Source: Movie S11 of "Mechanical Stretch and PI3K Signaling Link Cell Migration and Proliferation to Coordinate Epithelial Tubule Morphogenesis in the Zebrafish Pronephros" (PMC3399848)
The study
The authors film and manipulate the pronephros, the simple kidney of zebrafish embryos and larvae, to study how fluid flow in the tubule, movement of the tubule epithelial cells and cell proliferation relate to each other. They also compare the living kidney with a computer model.

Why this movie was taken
It tests a model prediction about what tubule cells do when luminal fluid flow is stopped abruptly. The kidney was mechanically obstructed (the text says distal obstruction; the methods describe a razor-blade incision just in front of the cloaca) and filming began immediately afterwards, between 1.5 and 2 days post-fertilisation. The fish is the ET11-9 transgenic; GFP (green) marks pronephric epithelium, described as the distal tubule domain. Some skin cells can also express GFP. Single panel, head to the left. Each frame is a flattened confocal stack; 33 frames, 20 min apart, about 10.7 h in all. No clock or scale bar is given.

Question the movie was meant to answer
How, if at all, do the tubule epithelial cells move after obstruction, in which direction, and does this change over time?

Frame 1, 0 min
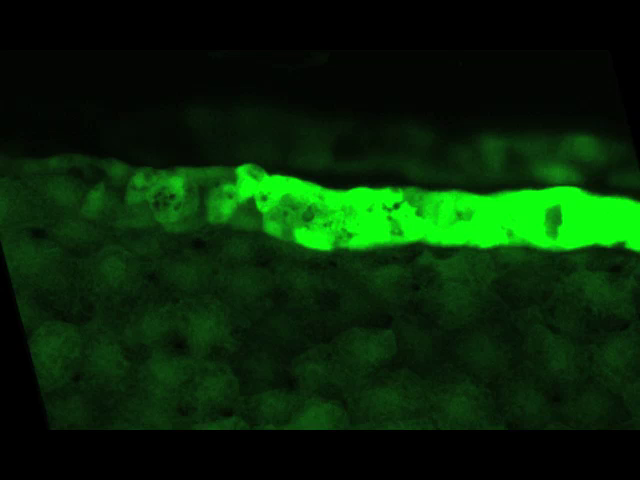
The pronephric tubule is a single-layered epithelial tube running along the trunk from the glomerulus, behind the head, to the cloaca. From earlier work, beating cilia, later joined by glomerular filtration, drive fluid tailward through its lumen, while its cells crawl collectively on their basal side the opposite way, toward the head and against the flow, staying joined as an intact epithelium. Blocking the outlet near the cloaca should stop bulk flow abruptly and probably raise pressure and stretch the wall upstream. The experiment asks whether the cells then keep, lose or redirect their migration.

At this starting point the distal tubule is a continuous cord, strongly expressing GFP toward the tail. Headward, expression falls off through a patchy stretch to weakly labelled, rounded, vacuole-like profiles, which could be low-expressing tubule cells or overlying skin. This uneven boundary and the dim patches within the cord, probably weakly expressing cells, offer landmarks for following movement. The tubule is not obviously ballooned, but saturated GFP in a flattened stack hides the lumen and most cell borders, so early distension cannot be excluded. The broad, faint cells on one side are probably skin. The blurred band of similar calibre running parallel on the other side is probably the opposite pronephric tubule, lying deeper, which may have been cut as well. One frame cannot show whether either tubule is moving.

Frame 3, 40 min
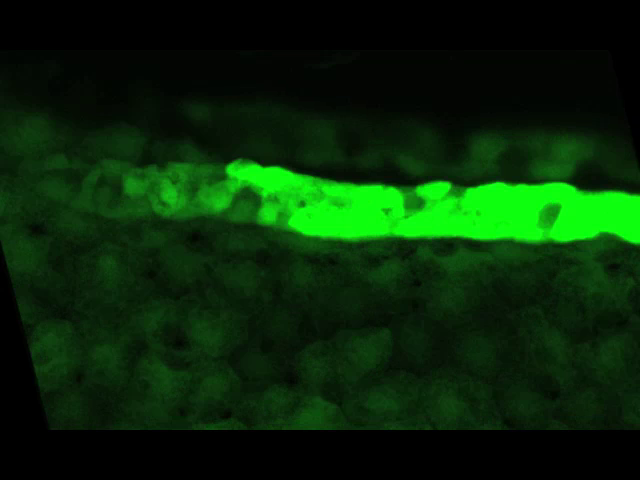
In the first 40 minutes after the blockage, the distal tubule rearranges locally but shows no fast collective migration. The strongly expressing cells at the headward boundary lie slightly closer to the head, while the dim patch further tailward barely advances and mainly tilts. Nearby skin also drifts slightly headward, so the tubule's own net movement is small and uncertain. It could be residual migration against the former flow.

Within the cord, the small dim pits give way to a clearer weakly labelled gap, leaving one strongly expressing cell or cell group outlined against it. Neighbouring cells are probably sliding or changing shape within the sheet, although altered depth in the flattened stack could contribute. The epithelium remains continuous. It is no wider, and its headward part looks slightly narrower, so there is no visible ballooning; pressure may be rising without distending the tube here, or the incision may have let fluid leak.

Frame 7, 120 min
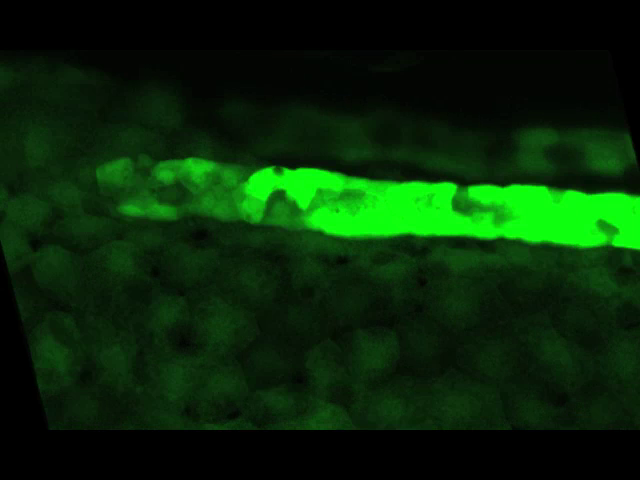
The tubule epithelium now moves tailward, the direction of the former flow and opposite to its normal migration. The dim patch in the cord and the weakly labelled gap headward of it advance fairly steadily throughout, by about one tubule width, and the boundary cells and weaker headward cells follow more slowly. Skin drifts the same way only a small fraction as far, so whole-embryo drift cannot explain most of this. The blurred band on the other side, probably the opposite tubule, travels tailward almost as far, so the response seems to be shared by both kidneys' tubules, although a pull from the wound on deep tissue could also move both.

Because the tailward cells move farthest, this stretch lengthens, suggesting a pull from the tail or uneven crawling rather than uniform sliding. In normal development the distal segments are drawn headward as the proximal tubule compacts (PMC5069491), so a stretched epithelium could recoil once flow no longer sustains headward migration. The cells also reshape: the dim cell at the boundary goes from rounded to a tall, narrow dome as strongly expressing neighbours extend around it, and the gap becomes an oblique cleft. The sheet stays continuous and still shows no obvious ballooning.

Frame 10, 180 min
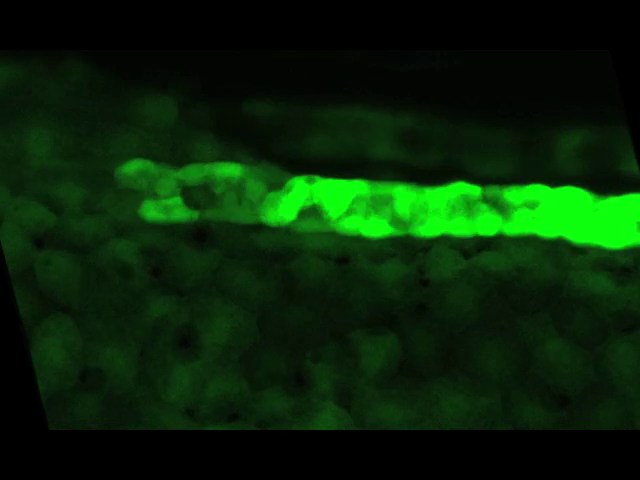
The tubule epithelium keeps moving tailward, now more as a unit. The boundary cells and the weakly labelled gap advance by similar amounts at a fairly steady pace, close to half a tubule width per hour, and the dim patch leaves the field on the tail side. The headmost weak cells still lag, so stretching now seems concentrated headward of the boundary, as expected if followers are being towed, although active crawling is also possible. Skin beside the tubule is almost stationary, which rules out whole-embryo drift. The probable opposite tubule again travels tailward about as far, as expected if losing flow affects both. Wounding remains a serious alternative cause: after laser ablation of a tubule segment, surviving epithelium migrates collectively into the gap (PMC4092191), and this cut could have opened such a gap at the tail end.

Within the sheet, the dim dome becomes a low wedge as its strongly expressing neighbours close in, suggesting that cells change shape while staying attached. Cells further tailward become separately visible and the cord's edge turns scalloped. They may be rounding or rearranging, but weaker apparent GFP also reduces saturation and could reveal existing borders. The tubule still shows no ballooning.

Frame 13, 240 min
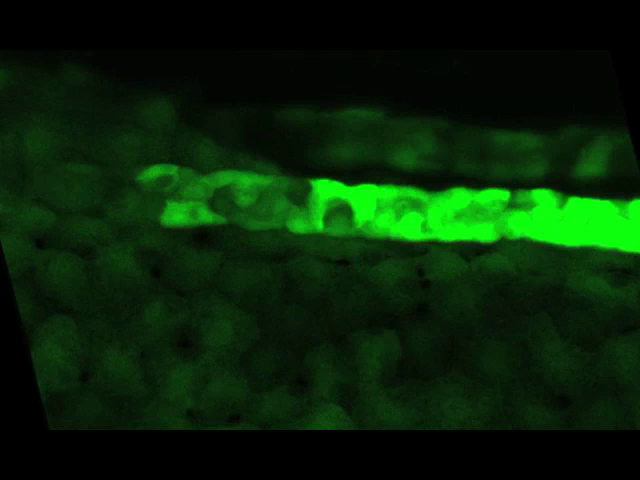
The tubule epithelium continues tailward at a nearly constant pace, opposite to its normal migration, four hours after obstruction. The headmost weak cells, which had lagged, now cover roughly three-quarters of the boundary cells' distance and speed up slightly. The moving domain is therefore spreading headward, as expected if tension passes through cell junctions and recruits followers, although they could also be starting to crawl on their own. Skin beside the tubule stays put, while the probable opposite tubule keeps moving tailward at a broadly similar pace. Both tubules thus move past stationary skin, whether through reversed migration or a shared pull on deep tissue.

The dim boundary cell regains height and rounds into an arch, so the earlier closing-in by its neighbours was a reversible shape change, not its expulsion. The headward strongly expressing cells become more upright, and the weak stretch ahead of them lengthens slightly, with rounded dark profiles that could be low-expressing cells or lumen. The epithelium stays continuous, with no clear ballooning.

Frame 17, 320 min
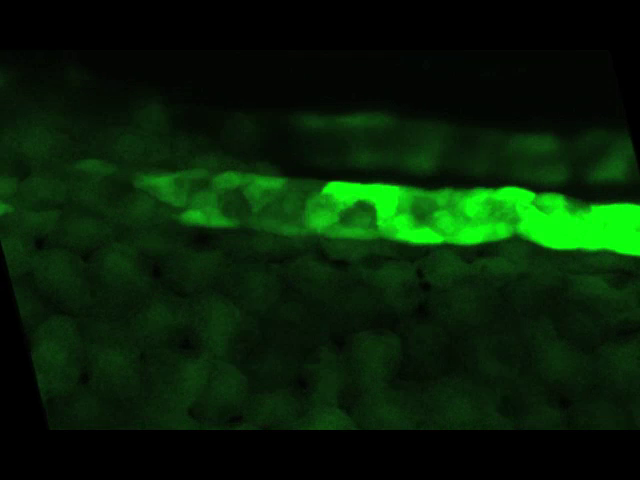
The tubule epithelium is still moving tailward more than five hours after obstruction, but apparently more slowly. The boundary cells and the notch further tailward advance most in the first 20 minutes, then creep, while skin on one side stays fixed. The probable opposite tubule slows in parallel and moves about as far as the boundary, so the two tubules share the time course as well as the direction. Lost flow, recoil and migration toward the wound could each produce that.

Headward, the response becomes uneven. The lower labelled cell follows tailward, whereas the upper one tapers and extends toward the head. It may be stretched between moving and anchored neighbours, or sending out a protrusion. Weakly labelled profiles also appear further headward, possibly tubule cells entering the imaged depth or raising expression.

The dim boundary cell broadens, then becomes an irregular wedge as its strongly expressing headward flank gives way to a weaker one. A second dim profile sharpens tailward of it. Shape changes thus continue within a joined sheet, and the tube has not clearly widened.

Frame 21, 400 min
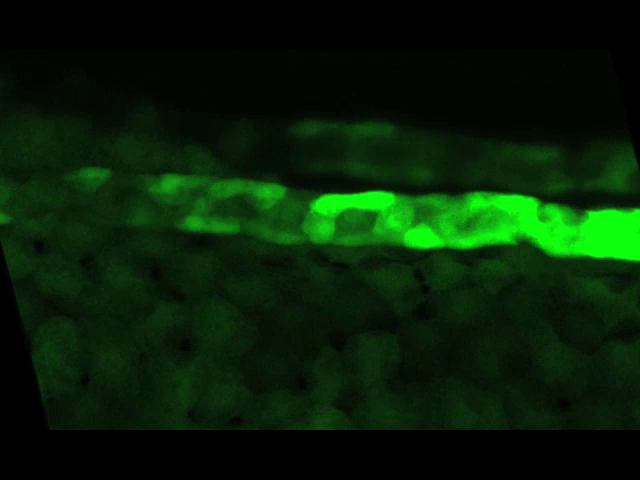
Tailward motion of the epithelium stalls over this interval, nearly seven hours after obstruction. The boundary cells and the notch tailward of them advance a little at first, then stop, and after about 360 min the boundary cells and the strongly expressing tail portion edge back toward the head. This reversal is small and partly reflects shape change, so it does not yet show resumed headward migration. The probable opposite tubule stalls at the same time, so an ending wound-driven pull, spent elastic recoil or slower crawling in both tubules could all explain it. The two tubules also shift sideways together relative to the skin, probably as passive displacement of deep tissue.

Headward, the tapered upper cell withdraws its tip tailward by 360 min, so its extension was transient; the lower cell stays roughly in place, and the isolated headmost cell becomes brighter. At the boundary, the dim wedge becomes an arch, then a broad, squarer profile, as the strongly expressing cell above thins into a cap. Cells thus keep remodelling without net travel. A dim core now separates labelled margins in places, possibly exposed lumen, but the tube has not widened.

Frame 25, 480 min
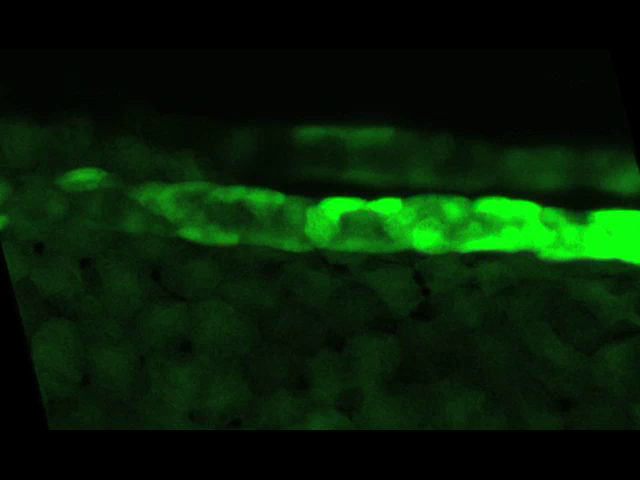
The tailward movement has ended at the boundary, and the cells ahead of it now shift toward the head. The isolated headmost cell first extends its headward end, by 440 min, then shifts as a whole and brightens; the headward end of the upper labelled cell advances mostly between 460 and 480 min, while the lower cell barely moves. Skin and the probable opposite tubule hold nearly still along the axis, so tissue drift does not explain this. Because the boundary stays about where it was, the stretch between lengthens; its cells are probably spreading or crawling headward on their own rather than being pushed from behind. This is too local to count as resumed collective migration.

The strongly expressing cap sends a short point headward at 420–440 min and withdraws it by 460, a transient extension. By 480 min the cap resolves into two lobes, from separating neighbours or possibly a division, though no mitosis is visible. Tailward, two strongly expressing cells become compact and rounded, and between 460 and 480 min neighbours fill the notch, shifting the tube's edge tailward without its cells clearly travelling. Remodelling thus outlasts net movement, with no clear ballooning.

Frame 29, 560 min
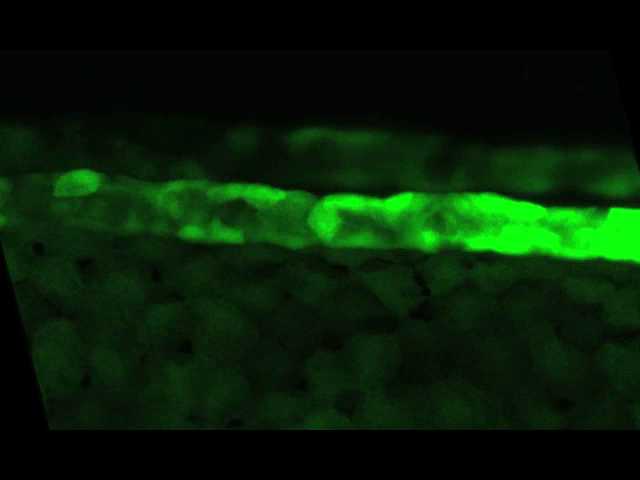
The two tubules now part company. The one in focus stays nearly stalled at its boundary while its strongly expressing tail portion creeps tailward again, so the stretch between lengthens. The probable opposite tubule instead drifts slowly headward, the normal direction, while skin stays fixed. A single pull from the wound on both cannot explain opposite motions; local crawling, or elongation of the tail cells along the tube, is more likely here, and headward migration may be recovering on the other side, though twisting of deep tissue could contribute. Neighbours also smooth the notched edge, and part of the tailward shift is probably their reshaping.

The cap's two lobes persist, joined by a slightly dimmer bridge. They are probably two neighbouring cells, old or newly divided, since no mitosis was seen. Tailward of it, a compact, strongly expressing cell extends a slender process across the tube around 500–520 min, then loses it and looks smaller, as expected of a cell changing its contacts within the sheet.

Headward, the upper cell's weak leading end fades or withdraws, while the headmost cell thickens and continues edging headward. A faint wall now links the two, supporting its identity as tubule. Headward spreading in this tubule has not become collective migration, and the tube has not ballooned.

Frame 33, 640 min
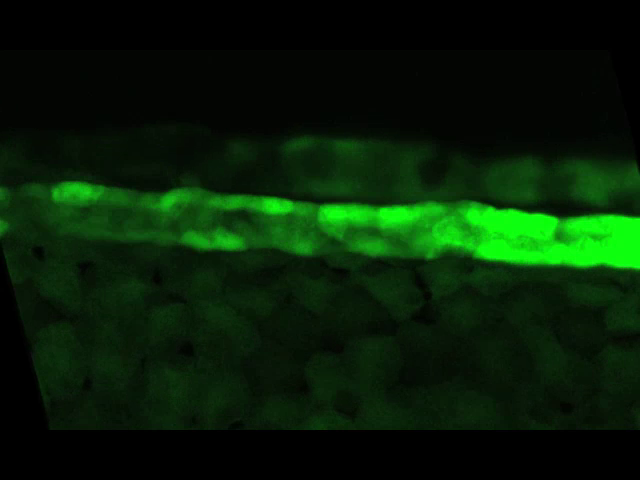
The tubule epithelium continues its slow tailward movement through the end of filming. The strongly expressing tail portion advances steadily, while the boundary cells move less, mostly by 600 min, and the labelled cells ahead barely follow. This graded stretch fits tension passed through cell junctions from tailward cells, although local crawling is possible. Skin stays fixed and the probable opposite tubule keeps drifting headward, so a shared pull cannot explain this late advance, though the sideways motion both tubules share is probably passive.

The headmost cell stays almost in place and brightens further. Around it a weakly labelled tube with two margins and a darker core emerges while skin dims, so these headward tubule cells are raising expression or coming out from under skin. The compact cell that had looked smaller expands into a rounded, dimmer profile, so its shrinkage was reversible; no division is visible. The dim boundary arch flattens as its strongly expressing flank recedes.

Overall, obstruction was followed by sustained tailward movement of both tubules, a stall with brief headward spreading, then slow tailward creep in this tubule and headward drift in the other. Collective headward migration never visibly resumed in the focused tubule, nor did it balloon. Without an unobstructed or incision-only control, this movie cannot separate lost flow from wounding as the cause.

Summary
The zebrafish pronephric tubule is a single-layered epithelial tube that carries fluid tailward. In earlier work, its joined cells crawled headward, against the flow. Here the distal tubule was filmed immediately after obstruction. For about 40 min the cells mainly rearranged locally, with slight, uncertain headward drift. From about 40 to 320 min the epithelium moved tailward, by roughly two tubule widths at the boundary between strong and weak GFP. Tailward cells led and headward cells lagged before following, as expected if tension passes through junctions, though local crawling is possible. A blurred parallel band, probably the opposite tubule, moved tailward on the same schedule. Motion slowed by 320 min and stalled by 400 min. Between 400 and 480 min a few headward cells spread toward the head while the boundary stayed nearly put. From about 480 min the tail portion of the focused tubule crept tailward again, with weaker following headward, while the opposite tubule drifted headward at a fraction of its earlier speed. Throughout, cells changed shape and probably contacts while the epithelium stayed continuous, and the tube never visibly ballooned.

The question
The movie answers this partly. It shows that the cells move after obstruction, mainly tailward, opposite to their normal migration, and that this changes over time. Comparing 120 with 320 min shows the main advance of the boundary, while skin stays nearly fixed. By 480 min the boundary has stopped and headward cells have spread. At 640 min the tail portion has advanced slowly again. Collective headward migration does not visibly resume in the focused tubule, but the probable opposite one turns headward after about 480 min, which would fit a transient reversal. An unobstructed tubule filmed later, at 2.5–3 dpf, in the same study moves headward throughout. The cause remains open: elastic recoil, a pull from the wound or repair migration toward the cut could contribute, since surviving tubule cells migrate into a gap after laser injury (PMC4092191). Flow and basal protrusions are not visible, and this movie has no pre-obstruction or incision-only comparison.

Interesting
1. Apparent GFP shifts along the tube. Near the boundary, strong signal becomes patchy by 320 min and weaker by 640 min, whereas the headmost cell's peak signal rises about 2.6-fold from 320 to 640 min and a weakly labelled tube appears around it, although skin dims. Uniform bleaching cannot explain the rise; changed expression, perhaps of segment identity, or changed depth could. Confidence in the rise is high, in its cause low. A second, constitutive tubule reporter and segment-marker staining would test this.

2. The two tubules move alike until about 480 min, then apart, and headward cells of the focused tubule also respond unequally: the upper cell extended and withdrew while the lower one stayed nearly fixed. Flow may have recovered in one tubule, and adhesion may vary between cells. The difference is fairly certain, its cause and the second tubule's identity less so. Dye clearance through each tubule, mosaic focal-adhesion reporters and laser cuts to measure tension would help.

3. The dim boundary cell repeatedly flattened and rounded, and a compact neighbour shrank and re-expanded, without visible division or expulsion. This could be reversible junction remodelling under load. Confidence is moderate, since projection can alter outlines. Unsaturated three-dimensional imaging with membrane and myosin reporters, with and without myosin inhibition, would test it.

